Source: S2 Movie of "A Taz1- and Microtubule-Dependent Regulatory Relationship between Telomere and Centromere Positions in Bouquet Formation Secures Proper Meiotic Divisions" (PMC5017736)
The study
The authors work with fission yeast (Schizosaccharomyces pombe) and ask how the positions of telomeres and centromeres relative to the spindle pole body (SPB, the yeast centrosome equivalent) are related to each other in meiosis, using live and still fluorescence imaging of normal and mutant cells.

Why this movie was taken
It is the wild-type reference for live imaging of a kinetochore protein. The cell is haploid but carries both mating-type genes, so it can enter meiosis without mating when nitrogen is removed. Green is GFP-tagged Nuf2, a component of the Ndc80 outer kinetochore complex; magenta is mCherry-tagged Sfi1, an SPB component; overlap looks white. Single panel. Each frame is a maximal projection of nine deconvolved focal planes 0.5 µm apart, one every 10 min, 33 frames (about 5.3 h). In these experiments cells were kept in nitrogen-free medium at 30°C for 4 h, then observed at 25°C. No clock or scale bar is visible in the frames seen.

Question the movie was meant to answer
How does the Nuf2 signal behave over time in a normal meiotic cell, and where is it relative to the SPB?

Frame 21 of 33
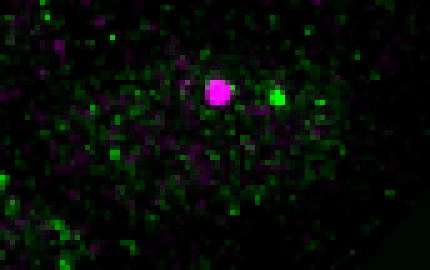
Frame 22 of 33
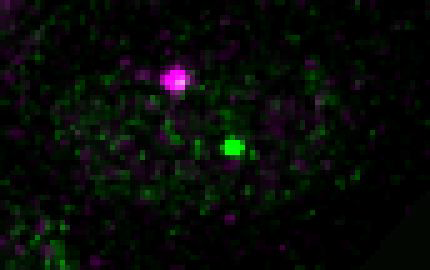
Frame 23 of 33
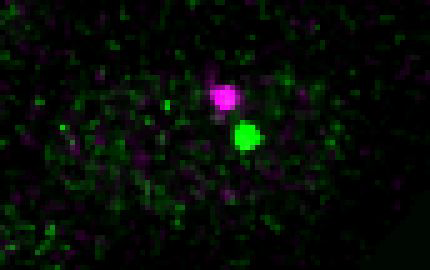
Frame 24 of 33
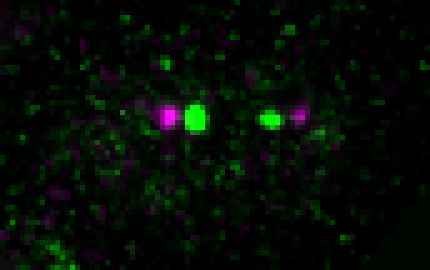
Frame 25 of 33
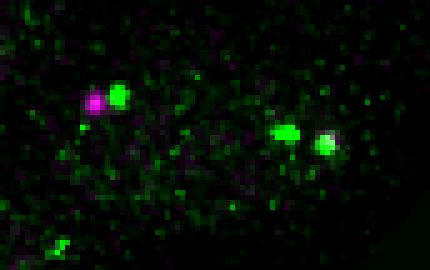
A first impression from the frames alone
Nuf2 returns as one compact focus at a distance from the SPB. Seen: after about 180 min without a convincing kinetochore signal, one small Nuf2 focus appears about a fifth of a cell length from the Sfi1 spot at 200 min. It is larger at 210 min, when it is over a quarter of a cell length away, and larger again at 220 min, when it is about a seventh away. It never clearly overlaps Sfi1. Known: Nuf2 leaves kinetochores in prophase and returns before meiosis I, and centromeres are released from the SPB. Inference: outer-kinetochore assembly does not need SPB contact, and the three centromeres may be clustered with each other independently of the SPB. Growth of a single focus over 20 min could be loading, gathering of separate kinetochores, or both. The faint pale pixels on the SPB at 210 min leave open that one kinetochore was already there.

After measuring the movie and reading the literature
Kinetochore protein returns away from the spindle pole
In the one normal yeast cell filmed, a lost kinetochore protein returns before the first meiotic division as a single small dot about 1-2 micrometres from the spindle pole; the source paper already shows this, and the movie cannot tell whether the dot is one centromere or several.

Two tests the first reader's inference needs cannot be run on these movies. Loading without SPB contact needs imaging faster than 10 min, and clustering needs a centromere marker in the same cell.

In fission yeast meiosis the outer kinetochore comes apart, centromeres leave the SPB, and the kinetochore is rebuilt before meiosis I. The first reader saw rebuilding appear as one compact Nuf2 dot away from the SPB.

That observation holds in 1 of 1 wild-type cell and 3 of 3 frames. The dot's contrast is 168-216 against a background 99th percentile of 81, and it is in the Nuf2-only version of the same cell. It lies 58, 89 and 44 display pixels from Sfi1, about 1.2, 1.8 and 0.9 um in projection. Foci that touch the SPB are 2-14 pixels off in prophase, and 25 in one frame before division, in the bqt1-delta cell, so channel lag is an unlikely cause. In that one mutant cell Nuf2 returns touching the SPB. There is no second wild-type movie.

Return off the SPB is ordinary. The source paper draws reformed kinetochores there, scores an off-SPB class, and plots its rise in haploid wild-type cells between 5 and 6 h. Fig 5B prints this very cell at the matching times. Reviews describe late-prophase return of the complex and scattered kinetochores later retrieved by microtubules. Brief SPB contact between frames is not excluded.

Independent clustering is not shown. The frame-21 dot measures 3057 displayed units; three separate dots in frame 25, probably the three chromosomes, measure 4098-4532. That would fit one kinetochore, or several partly loaded. But summed brightness rises from 8995 to 12756 between frames 24 and 25, and bright dots are clipped, so brightness cannot count kinetochores. In frame 21 an injected second dot half as bright is always found, one a quarter as bright usually missed; frames 22 and 23 were not tested. Weak spots in frames 21 and 22 are within background range. The one on the SPB in frame 22 is the highest there in frames 3-24, yet 4% of random positions reach it. In zygotes, three Ndc80-GFP kinetochore pairs have uncorrelated distances to the SPB, which weakens general clustering, though haploids lack homologs.

I judge this a true observation that the source paper already displays and explains. What is left, one-by-one or clustered reloading, is a question and not a finding. A Cnp1 marker with fast three-dimensional imaging of many cells would decide it.

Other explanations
For the position of the dot: 
1. Noise, hot pixel or bleed-through: 0.01. Against: 8 native px, three frames, present in Nuf2-only S1. 
2. Offset from sequential channel acquisition: 0.03. Against: SPB-touching foci are only 2-14 px off in prophase while the SPB moves between frames, versus 44-89 px here. For: the control is one mutant cell plus two wild-type frames, and one control frame reaches 25 px. 
3. Brief reassembly at the SPB between frames, then release: 0.06. Not testable at 10 min; nothing in frame 20 or 21 at the SPB supports it (contrast 18 and 23). 
4. Nuf2 particle not on a centromere: 0.02. For: centromere-free Nuf2 occurs at the SPB in taz1-delta (Fig 3E). Against: the dot is followed by the dividing kinetochores, although continuity across 10 min steps is assumed. 
For its content, given the main account: 
5. Clustered centromeres (two or three): about 0.5. For: no second focus half as bright in frame 21. Against: brightness within that of one frame-25 focus; in zygotes three kinetochore pairs have SPB distances uncorrelated between pairs (PMC4863148), an indirect comparison because this haploid has no homologs. 
6. One leading kinetochore, others dim: about 0.5. For: brightness; weak spots in frames 21 and 22. Against: those spots are within background range.

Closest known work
Nearest: PMC5017736 (source, opened). Same cell and frames, plus population scoring of off-SPB Nuf2. Left over: how many kinetochores the first dot holds, which this movie does not answer either. 
PMC1899494 (opened): review; the Nuf2-containing NMS complex reappears at the centromere in late prophase. Same event, no single-focus claim in the passages read. 
PMC8060462 (opened): review; after horsetail movement kinetochores are scattered, then retrieved to SPBs by microtubules. 
PMC4863148 (opened): Ndc80-GFP kinetochores far from SPBs at meiosis I onset, three pairs not correlated with each other, captured within minutes; zygotes, not haploids. 
PMC5674143 (opened): background on prophase exit and bqt1-delta. 
Original reports PMC1087238, PMC1679682 and PMC7682571 were not in the open collection and were not read.

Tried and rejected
Noise and cross-talk. Registration or acquisition lag. A definite kinetochore at the SPB in frame 22: only marginal. A second focus at least half as bright in frame 21: excluded by injection; not run for frame 22 or 23. Counting kinetochores by brightness: unreliable, because foci are clipped (4.6 to 17 saturated native px in frames 21-23), the sum is not conserved between frames 24 and 25, and the whole of frame 6 is darker, so scaling may vary. In bqt1-delta the automatic SPB detection gave a doubtful second peak in frame 4, and late frames with two poles were not used.

